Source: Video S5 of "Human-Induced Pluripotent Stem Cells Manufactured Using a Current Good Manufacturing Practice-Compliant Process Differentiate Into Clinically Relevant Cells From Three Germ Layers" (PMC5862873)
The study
The authors take human iPSC lines made from cord blood CD34+ cells and test directed differentiation towards several lineages. For the cardiac lineage, a near-confluent 2D culture on L7 matrix is treated with CHIR99021 (a GSK3 inhibitor that activates Wnt signalling), then with the Wnt inhibitor Wnt-C59, then kept in cardiac differentiation medium without either until day 14.

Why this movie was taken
It belongs to a test of CHIR99021 doses (2, 4, 6 and 8 µM). It shows line LiPSC-18R on day 14; the caption gives 2 µM, though the main text cites this video in a passage about 4 µM. Single panel, live unstained cells in transmitted light, with no fluorescent marker; videos were taken on a Nikon Eclipse Ti inverted microscope. No clock or scale bar is visible in the frames supplied; frame interval, duration and scale are not stated. Many frames are repeats (about 110 distinct of 964).

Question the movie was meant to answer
Does the culture show any spontaneous movement on day 14 at this dose, and if so, where and in what pattern?

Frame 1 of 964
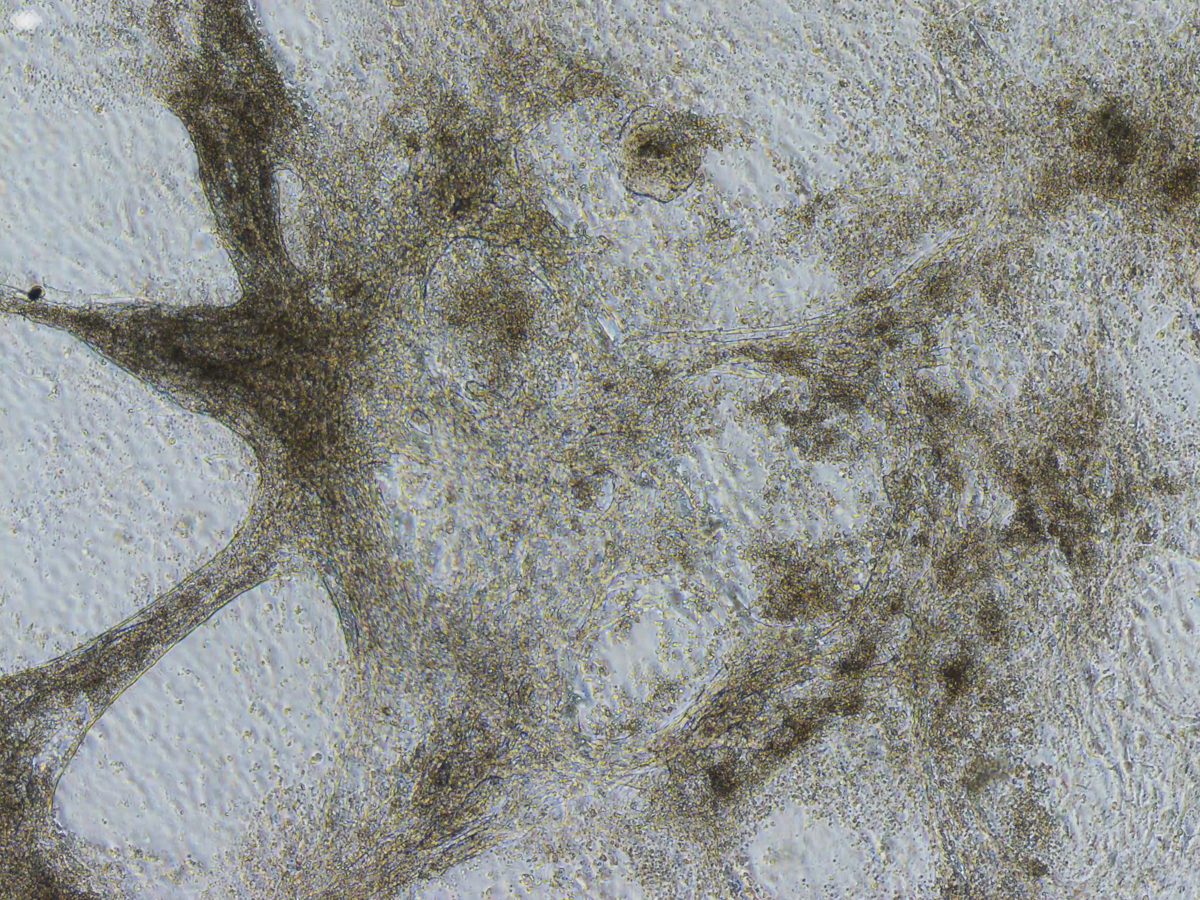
By day 14 this human iPSC culture has pulled itself into thick, multilayered cords joined to a patchier sheet, with flat, sparse cells or bare matrix in the gaps. Transmitted light darkens where cells are stacked, so the branching cords on one side and the scattered clumps on the other mark the deepest tissue. The cords' smooth, inward-curving edges, and the way they narrow between junctions, suggest a tissue under tension, held by actomyosin pull against its attachments.

The protocol copies embryonic heart induction: CHIR99021 blocks GSK3, so β-catenin builds up and drives cells toward mesoderm; Wnt-C59 then stops Wnt secretion, which favours cardiac fate. In other such cultures, cardiomyocytes begin beating at about one to two weeks. Spontaneous depolarization opens calcium channels, calcium releases more calcium from internal stores, sarcomeres shorten, and gap junctions pass the excitation on, so connected cells twitch together.

Too little or too much CHIR yields few cardiomyocytes, and the dose is what is being tested. Without a marker, cord shape cannot identify them, since stromal cells also form taut strands. One still frame cannot show beating; the test is whether cords or clumps shorten and relax repeatedly, and whether separate regions do so together.

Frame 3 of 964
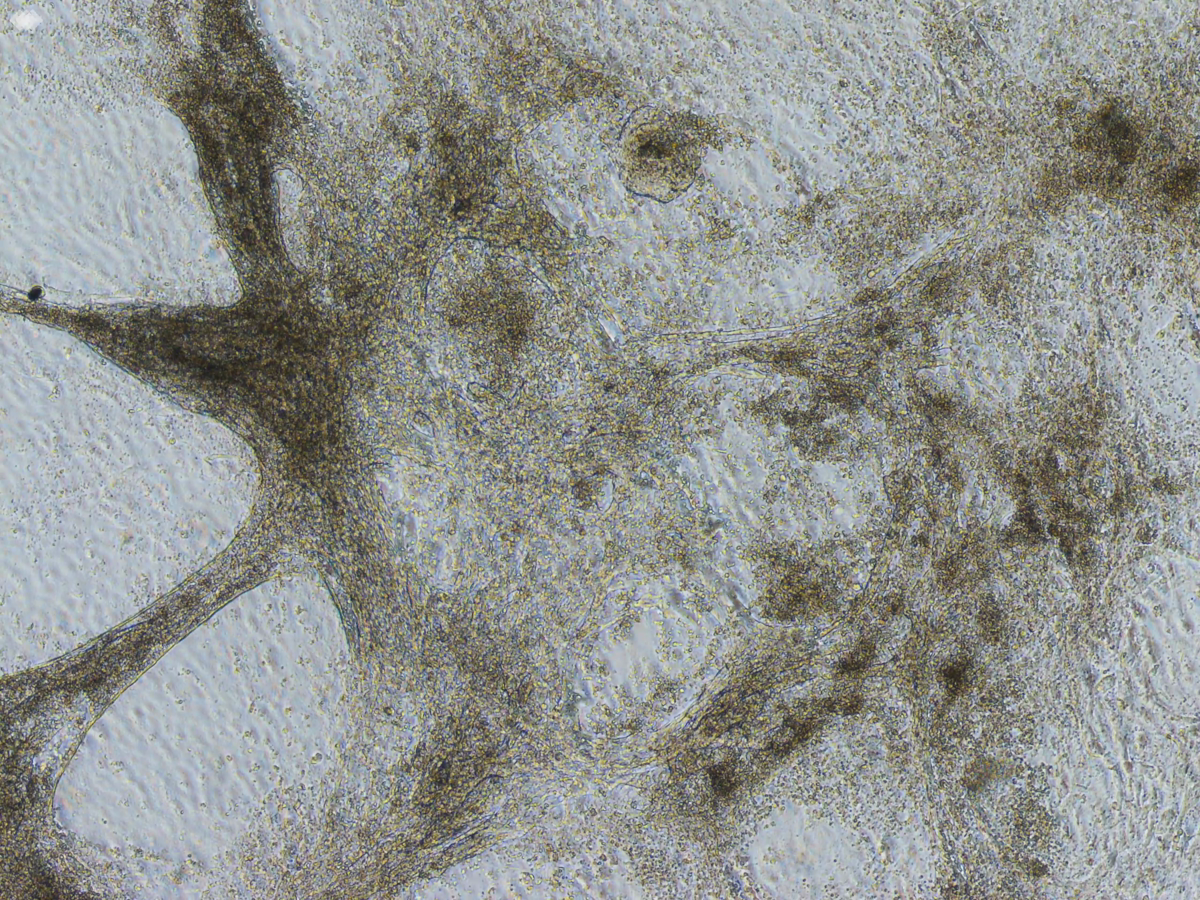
The sheet beside the thick trunk is probably contracting already. Cells along the trunk's flank, streaked at first as if moving during the exposure, snap into focus slightly nearer the sheet, while the dense patch between the arched gap and the pale gap shifts the other way, toward them. The tissue between has therefore shortened, by well under a cell's width. Bare matrix and the scattered clumps across the sheet stay put, so this is not stage drift or a general change of focus.

So fast a movement shared by many neighbours is too quick for crawling and suits coupled cardiomyocytes: an action potential raises calcium, sarcomeres shorten together, and the tissue attached to them is dragged along. One step cannot show a beat, since a single stromal twitch or a jolt to the tissue could look similar. The test is whether the flank recoils and is then drawn in again. The cords' steady shape still fits constant actomyosin tension underneath.

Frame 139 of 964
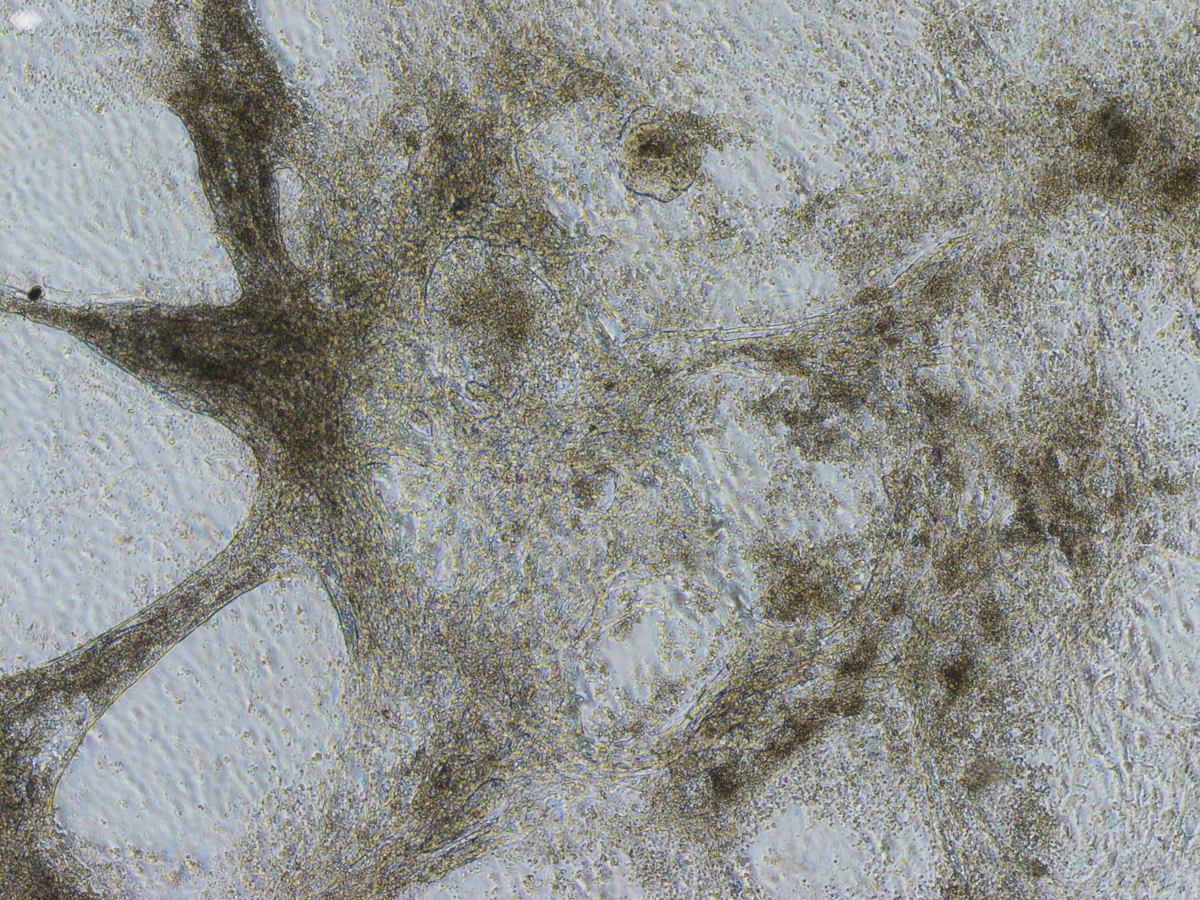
The tissue has recoiled and now makes a second, different movement. The flank first returns to its resting place; much of this stretch repeats one image, so the timing is uncertain. At the last moment the sheet is pulled outward: the dense patch between the arched gap and the pale gap moves away from the flank by a fraction of a cell's width, tissue on the pale gap's far side moves away too, and the trunk's junction shifts toward the tip of its tapering spike. The sheet between lengthens by about 1%, while the spike shortens by under 1%. Bare matrix and the more distant clumps hardly move.

A sheet being stretched while the cord beside it shortens suggests that contracting cells in the cords and around the sheet pull on it, opposed by elastic tissue and matrix adhesion. An alternative is that the sheet itself lets go of some tone. Either way many cells move together, including the thick cord, which fits excitation shared through gap junctions better than stromal tension alone.

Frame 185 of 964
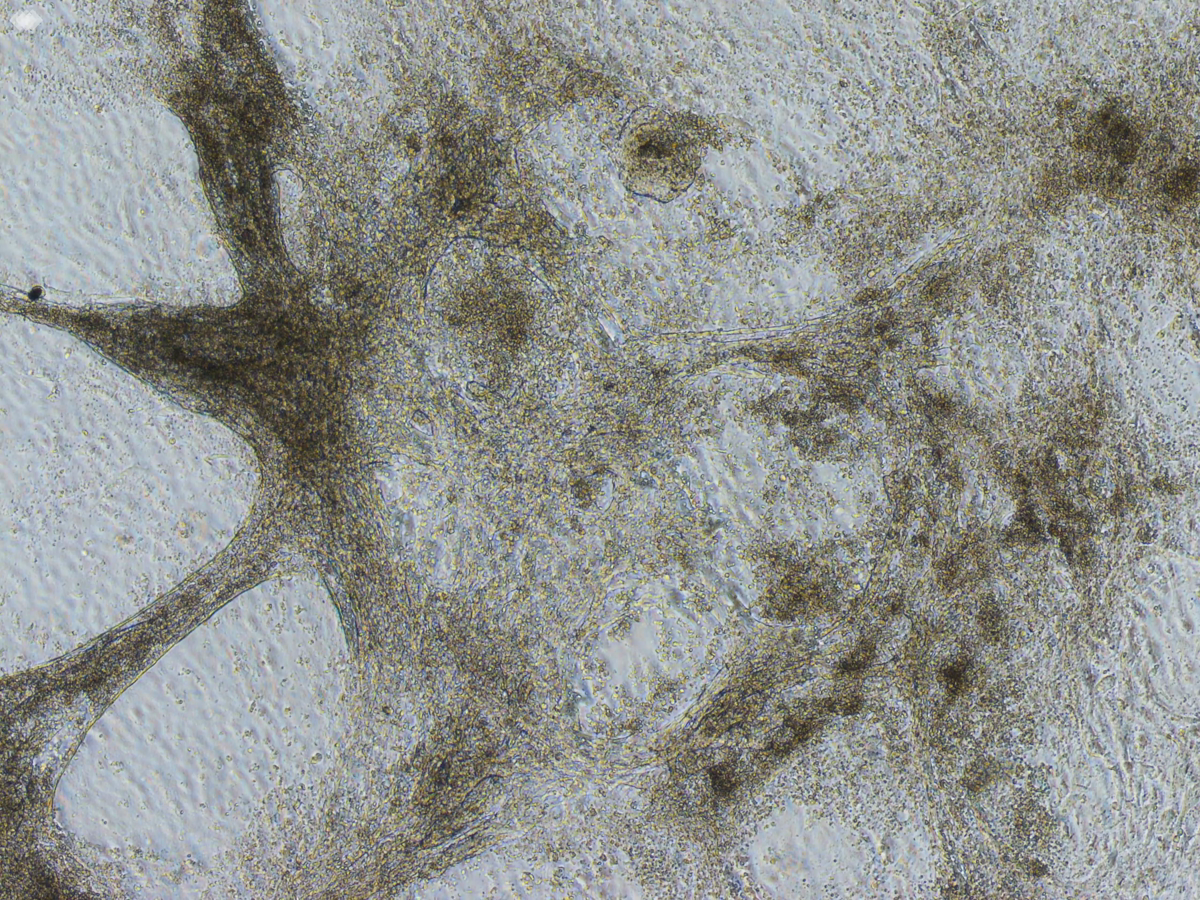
The tissue relaxes from the outward pull. The dense patch between the arched gap and the pale gap goes about half way back toward the flank and then all the way, and the trunk's junction returns with it, so that by the end flank, gap rims and cord lie where they rest between movements. The grain near the dense patch is slightly smeared at the half-way moment, as expected of cells still travelling.

This return to the same place is what separates a beat from crawling or remodelling, which would leave cells displaced. In cardiomyocytes it would follow the fall of calcium, as the SERCA pump refills the stores and the sodium-calcium exchanger expels the rest; cross-bridges detach and stretched neighbours and matrix pull the tissue back. Because cord and sheet return together, they are mechanically joined, though this does not show which of them produces the force.

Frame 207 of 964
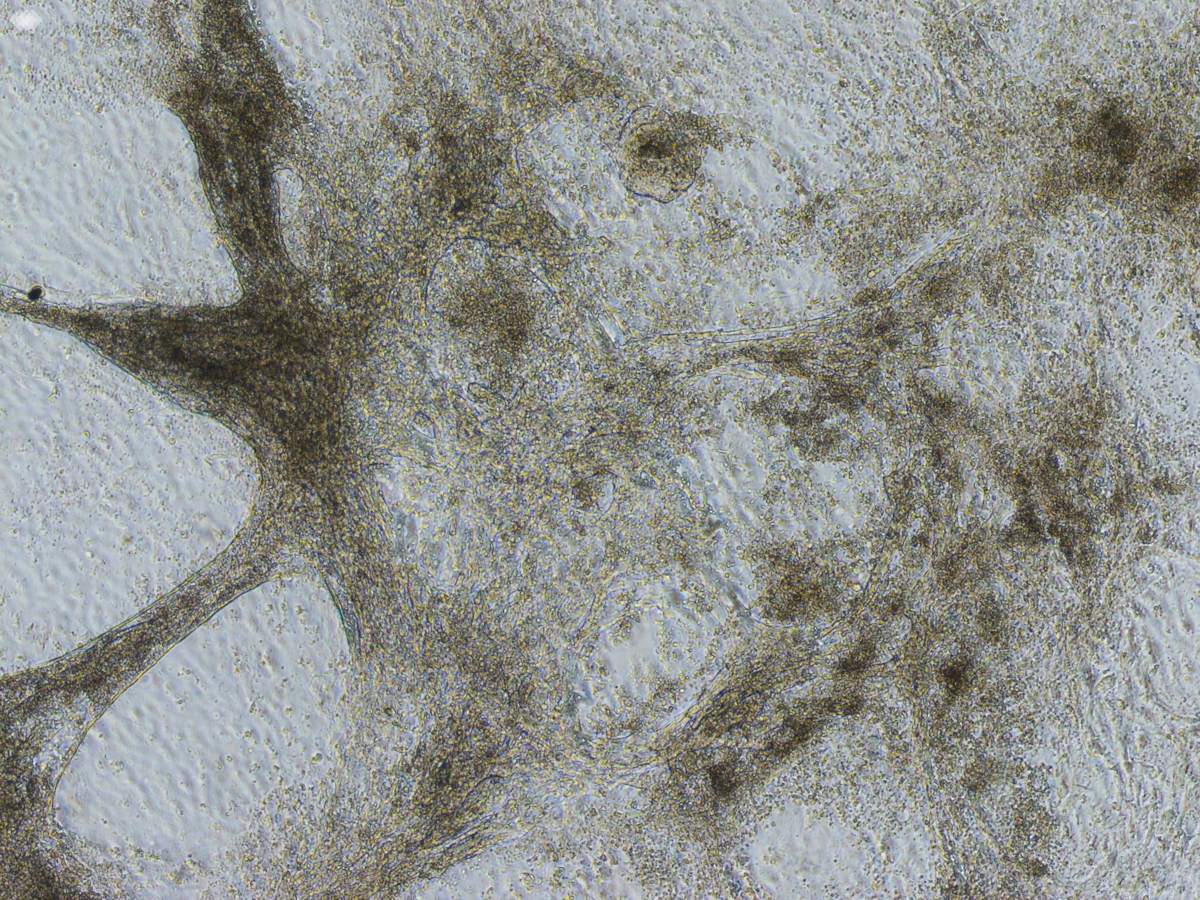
The sheet contracts inward again. Cells along the trunk's flank, with the arched margin beside them and the narrow oval opening, are drawn together into the sheet by a fraction of a cell's width, and the small clump with its ring-like opening and the dome-like patch follow less far. The dense patch between the arched gap and the pale gap hardly moves, so the sheet between it and the flank shortens by about 1 to 1.5%. The scattered clumps beyond the pale gap stay still.

This repeats the movement seen at the very start, in the same place and direction. A repeat makes rhythmic cardiomyocyte shortening the likely cause and a chance jolt unlikely. It also differs from the outward pull: here the sheet shortens, there it was stretched. Different groups of cells may therefore be pulling at different times, with each stretching the other, although so few moments per cycle cannot settle the order.

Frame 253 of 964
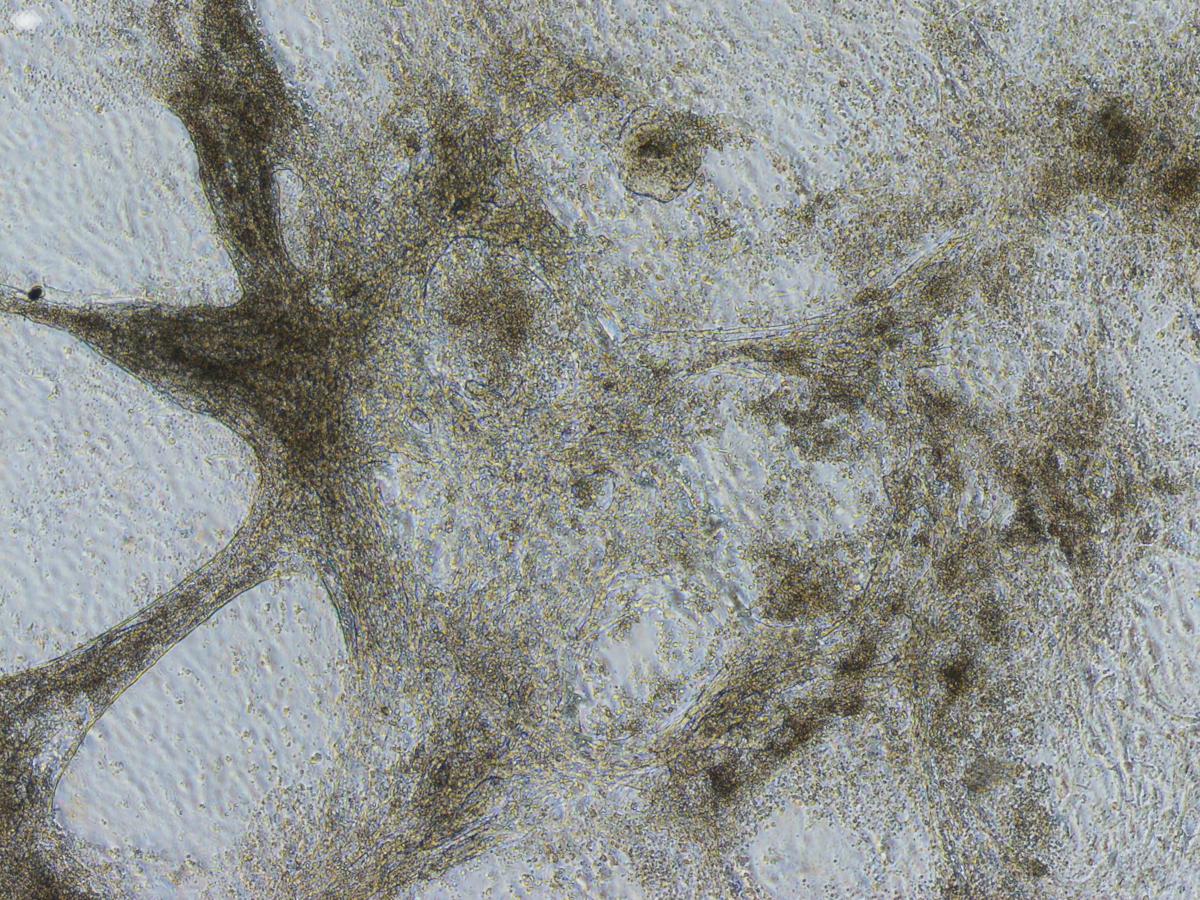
The flank recoils from its contraction and swings past its resting place. Midway, cells along the trunk's flank smear into streaks while the scattered clumps and bare matrix stay sharp, as expected if only this strip is moving fast during the exposure. By the end the strip is crisp again and lies a little nearer the trunk than at rest, while the dense patch between the arched gap and the pale gap has begun to move away from it. The sheet between them is lengthening.

A passive recoil should stop near the resting place. The overshoot toward the trunk suggests that shortening cells on the trunk side now pull the flank, although elastic rebound could add to it. The trunk and sheet thus seem to load each other in turn. The movement involves a continuous band of tissue, which fits electrically coupled cells, but calcium was not recorded and their identity is inferred from rhythm alone.

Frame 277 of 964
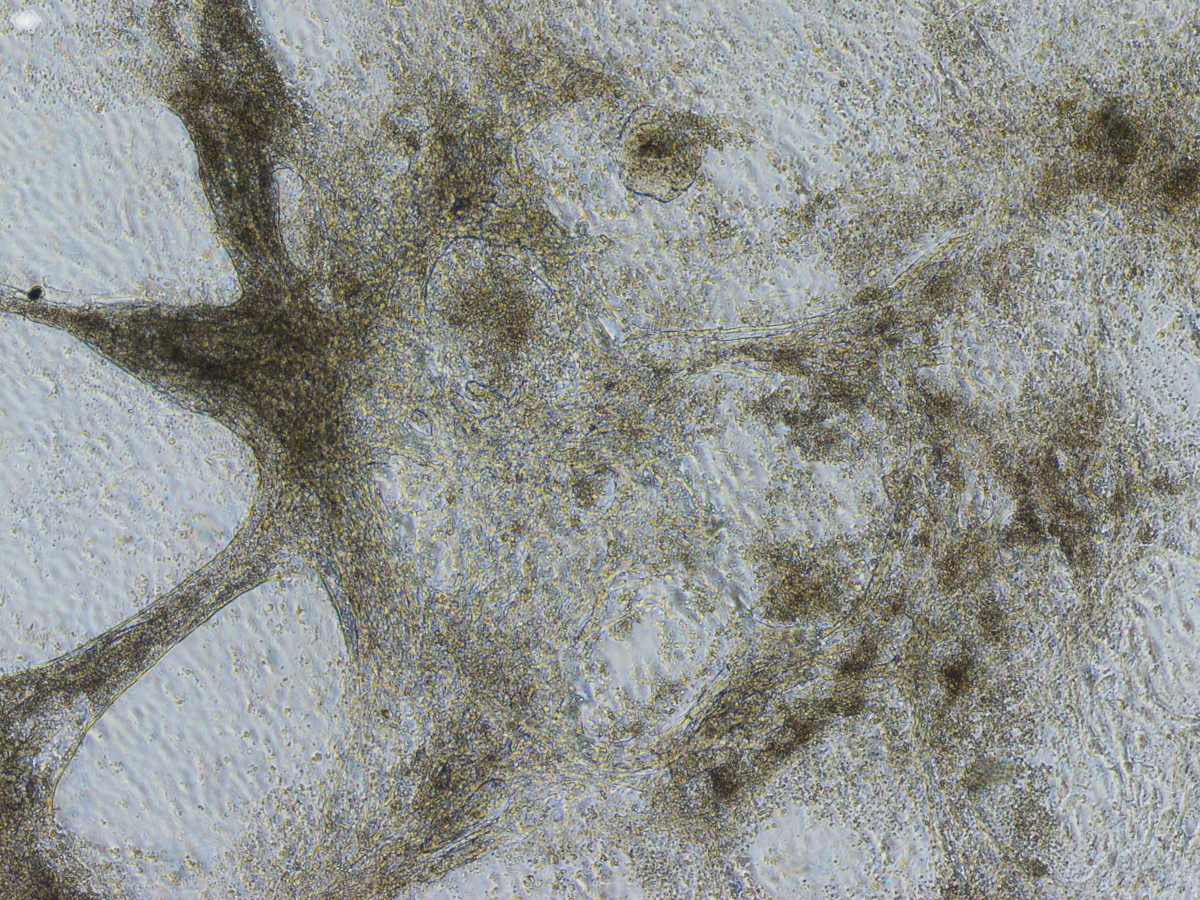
The outward pull returns in full. The dense patch between the arched gap and the pale gap is carried away from the flank, the tissue on the pale gap's far side moves outward so that the gap widens by about 1%, and the trunk's junction shifts toward the tip of its spike, which shortens again. The displacement closely matches the first outward pull, with bare matrix and distant clumps steady.

The same shape at nearly the same size is strong evidence for a repeating contraction rather than wandering cells. The spike's small shortening shows that a thick cord changes length with the rhythm as well as holding steady tension. In other hiPSC-cardiomyocyte sheets, motion analysis found contraction starting at several sites and suggested that the central region may be passively stretched [PMC7511828]; something similar probably happens here. Cells drawn out along the flank lie parallel to the line of pull, as both cardiomyocytes and stroma can.

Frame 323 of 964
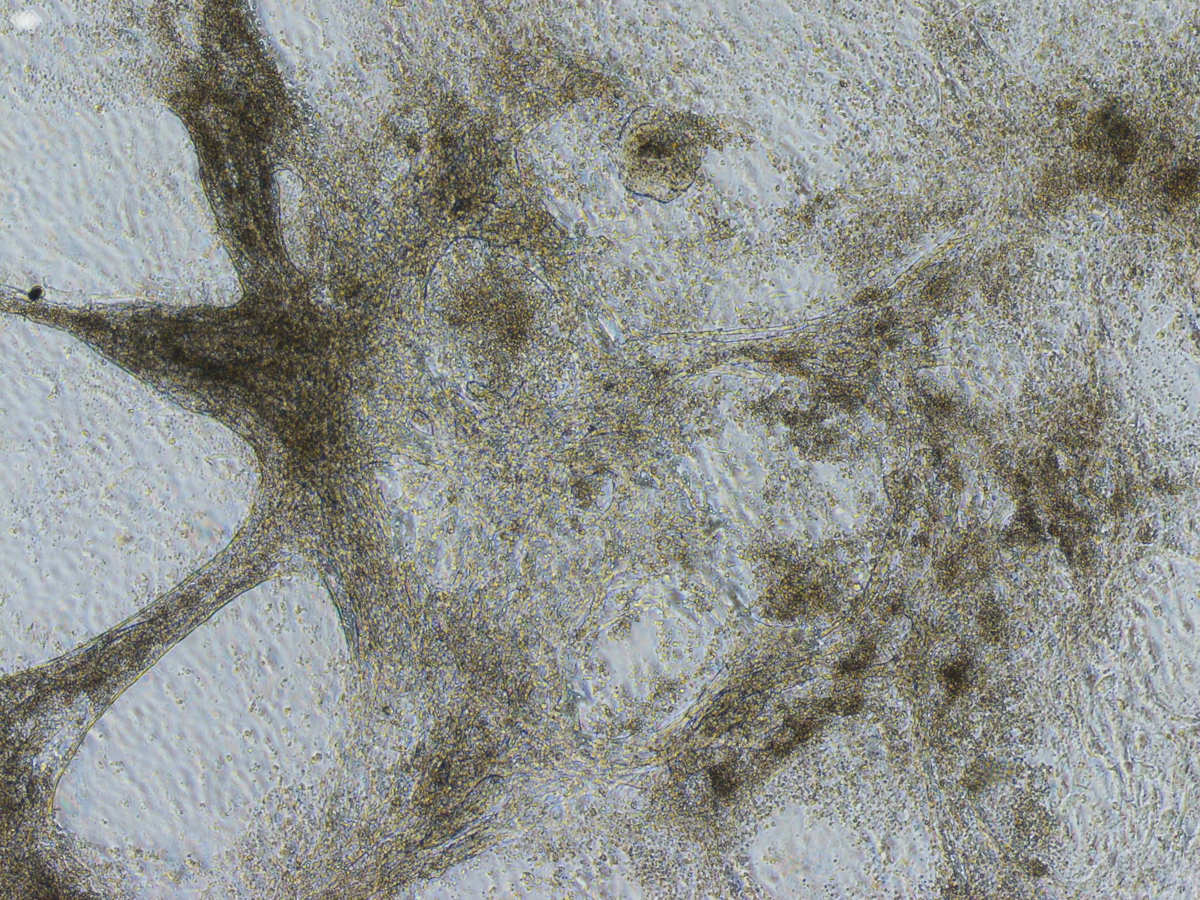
The tissue relaxes after the second outward pull. The dense patch between the arched gap and the pale gap slides back toward the flank in two visible stages, and the gap's far rim and the trunk's junction return with it. The strands near the dense patch that look darker and more bunched at the end are therefore tissue that is no longer stretched, not a new pull. By the last moment flank, rims and cord all match the earlier resting arrangement.

A reset this exact fits elastic recoil as calcium falls and cross-bridges detach. The way down is captured at an intermediate stage, as it was after the first outward pull. That hints at a graded release, as expected when calcium is cleared gradually, but too few moments are stored to measure its speed. Nothing yet shows which cells generate the force.

